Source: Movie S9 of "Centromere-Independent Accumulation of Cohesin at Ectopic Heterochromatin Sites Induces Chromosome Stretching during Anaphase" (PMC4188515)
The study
The authors use living brain cells of Drosophila melanogaster larvae to ask how the position of cohesin, the protein complex that holds sister chromatids together, affects chromosome segregation in mitosis. They use rearranged chromosomes and mutants.

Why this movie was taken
It compares a control neuroblast (left panel) with a wapl[C204] mutant neuroblast (right panel). Wapl is a protein that helps remove cohesin from chromosome arms; wapl[C204] is a probable null allele, and its chromosomes are not rearranged. DNA is labelled with the histone H2AvD-mRFP1, shown in greyscale; brighter means more labelled chromatin. Intact third-instar larval brains were imaged by spinning disk confocal microscopy, so other labelled material surrounds the cell of interest. The printed clock runs from 0:00 to 12:00, read here as minutes:seconds; in the matching figure 0:00 is defined as anaphase onset. Some of the file's 11 frames are repeats (about 7 are distinct). No scale bar is visible.

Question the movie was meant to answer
Does loss of Wapl change how the chromosomes look and move during division, compared with the control?

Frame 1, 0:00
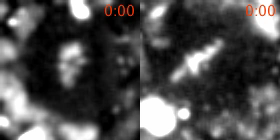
Each panel centres on a larval neuroblast, a large neural stem cell that normally divides unequally to renew itself and bud off a small daughter. H2AvD-mRFP1 marks its chromatin, while the dark zone around the chromosomes is unlabelled cytoplasm, including the unseen spindle; the bright bodies outside are chromatin of neighbouring cells. Cohesin holds sister chromatids together from replication onward. In many animal cells, Wapl releases much of the arm cohesin before metaphase, whereas centromeric cohesin is protected until separase cuts it and spindle microtubules pull the sisters apart. In flies, wapl mutations impair release of cohesion along the arms but loosen it in pericentric heterochromatin [PMC5831647]. The comparison asks whether that alters chromosome shape or sister separation.

Both cells have gathered their chromosomes into a plate, and neither has two separate sister masses yet. The control's chromatin is broad and lumpy, with a dimmer area within it, which may be sisters starting to part or arms splaying from the plate. The mutant's is a longer, narrower, brighter bar with a central bulge. The study's two-colour movie of this same mutant cell shows the cohesin subunit Rad21 still strong along most of the bar at this time. Neuroblasts clear Rad21 just before anaphase [PMC7886193], so the mutant is probably still in metaphase, slightly before true anaphase onset. A tight bar fits arms held together by retained cohesin, but a plate seen more nearly edge-on would also look thin. The mutant chromosomes can evidently still align without Wapl.

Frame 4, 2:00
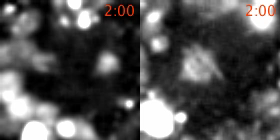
The control neuroblast has finished pulling its sister chromatids apart, while the mutant's chromatin is still one connected mass. Within two minutes the control plate has become two well-separated masses near opposite sides of the cell, with no visible chromatin between them. The left mass has short prongs toward the midzone, probably arms trailing behind their centromeres. A clean gap means the sisters have lost whatever cohesin still linked them, presumably through separase, so spindle forces could move them freely.

The mutant bar has shortened and dimmed into a streaky mass more than twice as thick along the likely spindle axis, with a thin strand extending the same way. This suggests sisters caught partway through separation, with an arm trailing or stretched. The two-colour movie of this cell shows Rad21 almost gone from the chromatin, down to just above cytoplasmic level. Separase has therefore probably acted already, and bulk cohesin is not what still joins the mass; a small residue or DNA intertwining could be. A wild-type neuroblast in the same study goes from plate to parted sisters in under a minute. With two-minute sampling, the mutant may simply have started anaphase later after 0:00, and a tilted spindle could overlay two groups. Slow separation is not shown.

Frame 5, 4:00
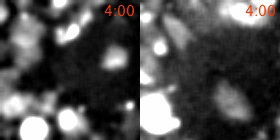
The wapl mutant neuroblast has now parted its sister chromatids: the single mass has resolved into two well-separated groups, with no chromatin bridge visible between them in this plane. They lie about one and a half plate lengths apart, the same relative distance as the control's sisters at 2:00, so the mutant trails by no more than about one sampling interval. Its two-colour movie shows no Rad21 enrichment on the larger cell's chromatin, so separase can evidently clear cohesin, including extra left on the arms, and the spindle can complete segregation. This rules out a lasting failure to separate here; the mass at 2:00 was an earlier stage of anaphase, perhaps overlapped in projection.

Both mutant groups are drawn out roughly along the line between them, the direction of the earlier strand, with tapered ends toward the midzone. Arms probably trail behind centromeres that lead poleward. Wild-type sisters taper this way briefly too, so the shape alone does not show that arm linkage let go late. The lower group lies in the large body of cytoplasm and is probably the one the renewed neuroblast keeps.

The control's clear daughter mass stays compact and has shifted only slightly, as expected once poleward movement is largely over. Its partner can no longer be told apart reliably from neighbouring chromatin.

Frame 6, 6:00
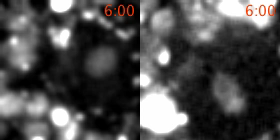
The control neuroblast is now in telophase, rebuilding an interphase nucleus from its clear daughter mass. That mass has become a larger, smoother oval, about a third wider and less than half as bright, as expected when falling Cdk1 activity lets chromosomes decondense and spreads the same H2AvD-mRFP1 through more volume. Fly neuroblasts keep a fenestrated nuclear envelope through mitosis and reseal it around each daughter about 200 s after anaphase onset [PMC8491657], so the boundary here is probably resealed rather than built anew. The nucleus also sits further from the pole, probably because spindle pull has ended, though a focus shift could add to the dimming.

The mutant's clearer daughter group has hardly changed in size or elongation and has dimmed only slightly, with its pole-facing end brightest, so it has at most begun decondensing. It has moved a little back toward the midzone. This lag fits its later visible separation. Excess cohesin is an unlikely cause, because Rad21 is not enriched on this chromatin in the two-colour movie of the cell. A rounded body near its former partner may be the sister nucleus, though it cannot be followed with confidence. No bridge is visible, so sister separation has held.

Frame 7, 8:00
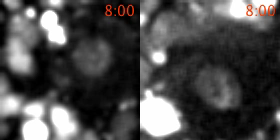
Both neuroblasts are now swelling their daughter nuclei, and the mutant has caught up some of its lag. Its elongated, pole-weighted mass has opened into a broad oval about a fifth wider and spread back toward the midzone, so chromatin that stayed uneven at 6:00 is decondensing within an expanding nucleus, probably as nuclear import draws in protein and water. Rad21 has hardly returned to this chromatin in the two-colour movie of the cell, so this step says little about retained cohesin; a later anaphase start remains the simpler reading of the lag.

The mutant chromatin is still patchy, brightest along its pole-facing side around a darker interior. That gap may be a re-forming nucleolus, which excludes most chromatin, or a hollow left by the curved anaphase chromosome mass. A wild-type neuroblast in the same study shows similar dark patches as its nucleus first swells, so the pattern need not reflect loss of Wapl. The control nucleus is about a third wider than at 6:00 and more even than the mutant's, with faint texture, and has moved further toward the cell centre. In other fly neuroblasts the stem-cell nucleus grows extensively at this stage while the small daughter's hardly does [PMC8491657], so this is probably the renewed neuroblast. No chromatin bridge is visible in either cell.

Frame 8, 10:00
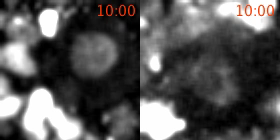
The control neuroblast is still enlarging its new nucleus, which is now nearly a fifth wider and still round, as expected when nuclear import and membrane addition continue into early interphase. In fly neuroblasts this growth draws on a reservoir of nuclear and ER membrane kept mainly by the stem cell [PMC8491657]. Its H2AvD-mRFP1 signal is fairly even and about two-fifths brighter than at 8:00. Spreading the same chromatin through more volume should dim it, so the optical section has probably moved closer to the middle of the nucleus, with import of labelled histone a possible contributor; some of the apparent growth may therefore be a change of section.

The mutant chromatin has become fainter and its border harder to trace, which fits further decondensation, but nearby nuclei also changed outline and the haze rose, so loss of focus could explain much of this. A dark area still sits within the patchy chromatin. Its persistence slightly favours a nucleolus over a transient hollow. The mutant nucleus shows no clear arrest or re-condensation, and neither cell shows a bridge, so the lasting difference is at most one of chromatin texture.

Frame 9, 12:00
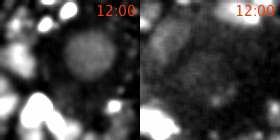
The control neuroblast has settled into early interphase: its nucleus is almost perfectly round, only about a twentieth wider than at 10:00, and evenly filled with H2AvD-mRFP1, so the fast phase of nuclear swelling is probably ending.

The mutant chromatin has spread into a faint, broad, roughly round area, with a small bright spot and a weaker one left on its pole-facing side. These are probably pericentromeric heterochromatin, which stays compact in interphase and would lie there because centromeres lead poleward in anaphase. In the two-colour movie of this cell, Rad21 is faintly reappearing at the weaker spot. Wild-type neuroblasts in the study also gather Rad21 and bright chromatin on the pole-facing side of the new nucleus, so this looks like normal reloading of cohesin rather than an effect of losing Wapl. The darker interior is no longer distinct, which weakens the nucleolus reading at 10:00 and makes a filled-in hollow about as likely. Neighbouring nuclei have changed too, so a focus shift could explain part of this.

Neither cell shows a chromatin bridge. In this pair, loss of Wapl goes with a different-looking metaphase plate and visibly later separation, by no more than about one two-minute interval, but it does not prevent segregation or decondensation.

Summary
Cohesin holds sister chromatids together until separase cuts it and the spindle pulls them apart; Wapl normally strips much of the arm cohesin earlier. At 0:00 both neuroblasts had aligned their chromosomes, broad and lumpy in the control, a narrow bright bar in the wapl mutant. By 2:00 the control had two well-separated sister masses, whereas the mutant chromatin was one streaky mass with a thin strand probably along the spindle axis. By 4:00 the mutant sisters had also parted, as elongated, tapering groups with no visible bridge, at the relative distance the control had reached at 2:00.

The study's two-colour movie of this same mutant cell shows Rad21 still on the plate at 0:00, nearly gone at 2:00 and not enriched at 4:00. The mutant was therefore probably still in metaphase at 0:00, and lost its bulk cohesin before its sisters were visibly apart.

The control then decondensed its clearer daughter chromatin into a smooth oval by 6:00 and enlarged it into a round, even nucleus by 12:00, probably the renewed neuroblast's. The mutant's chromatin was still elongated and uneven at 6:00, opened by 8:00, and was broad, faint and patchy by 12:00. Segregation and decondensation therefore proceeded without Wapl, but with drawn-out chromosomes and a visible lag. The second daughter could not be followed reliably in either cell.

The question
Partly. In this pair, the mutant chromosomes look different: a narrow bar at 0:00, an unresolved streaky mass at 2:00 when the control has separated, and elongated sister groups at 4:00 beside the control's compact mass. The narrow bar fits arms held together by extra cohesin, and Rad21 covers most of it, whereas in a wild-type neuroblast of the study Rad21 forms a narrow central line. A difference in movement is less certain. Wild-type sisters part in under a minute, so an anaphase that began later within the two-minute gap would produce the whole lag. Rad21 loss by 2:00 argues against bulk cohesin holding the arms afterwards, although a residue or DNA intertwining could still stretch them. Spindle tilt, plate orientation and focus could contribute. The 4:00 frame argues against a complete block to segregation. One cell per genotype cannot establish how typical this is.

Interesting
1. The control nucleus widens about 1.65-fold from 6:00 to 12:00, roughly four- to fivefold in volume if spherical, while moving from the pole toward the cell centre. This probably reflects nuclear import, a membrane reservoir that fly neuroblasts keep for the stem-cell nucleus [PMC8491657], and loss of spindle pull. I am confident of the apparent growth, less of its size, because the signal brightens from 8:00 to 10:00 and focus shifts. Z-stacks with nuclear-envelope and import reporters would test it.

2. The mutant chromatin surrounds a darker interior at 8:00–10:00 that is indistinct by 12:00. It could be a nucleolus or a hollow left by curved anaphase chromosomes; a wild-type neuroblast shows similar patches as its nucleus first swells. Confidence is low; a fibrillarin marker would distinguish them.

3. Bright spots remain on the mutant nucleus's pole-facing side at 12:00. They are probably pericentromeric heterochromatin keeping its anaphase orientation: after 12:00 in the two-colour movie of this cell, Rad21 builds up on that side, as it does in a wild-type neuroblast. Their absence from this control may only reflect its focal plane. Confidence is moderate. Labelled HP1 and a centromere marker in many cells, with a Wapl rescue, would show whether Wapl affects their compaction.

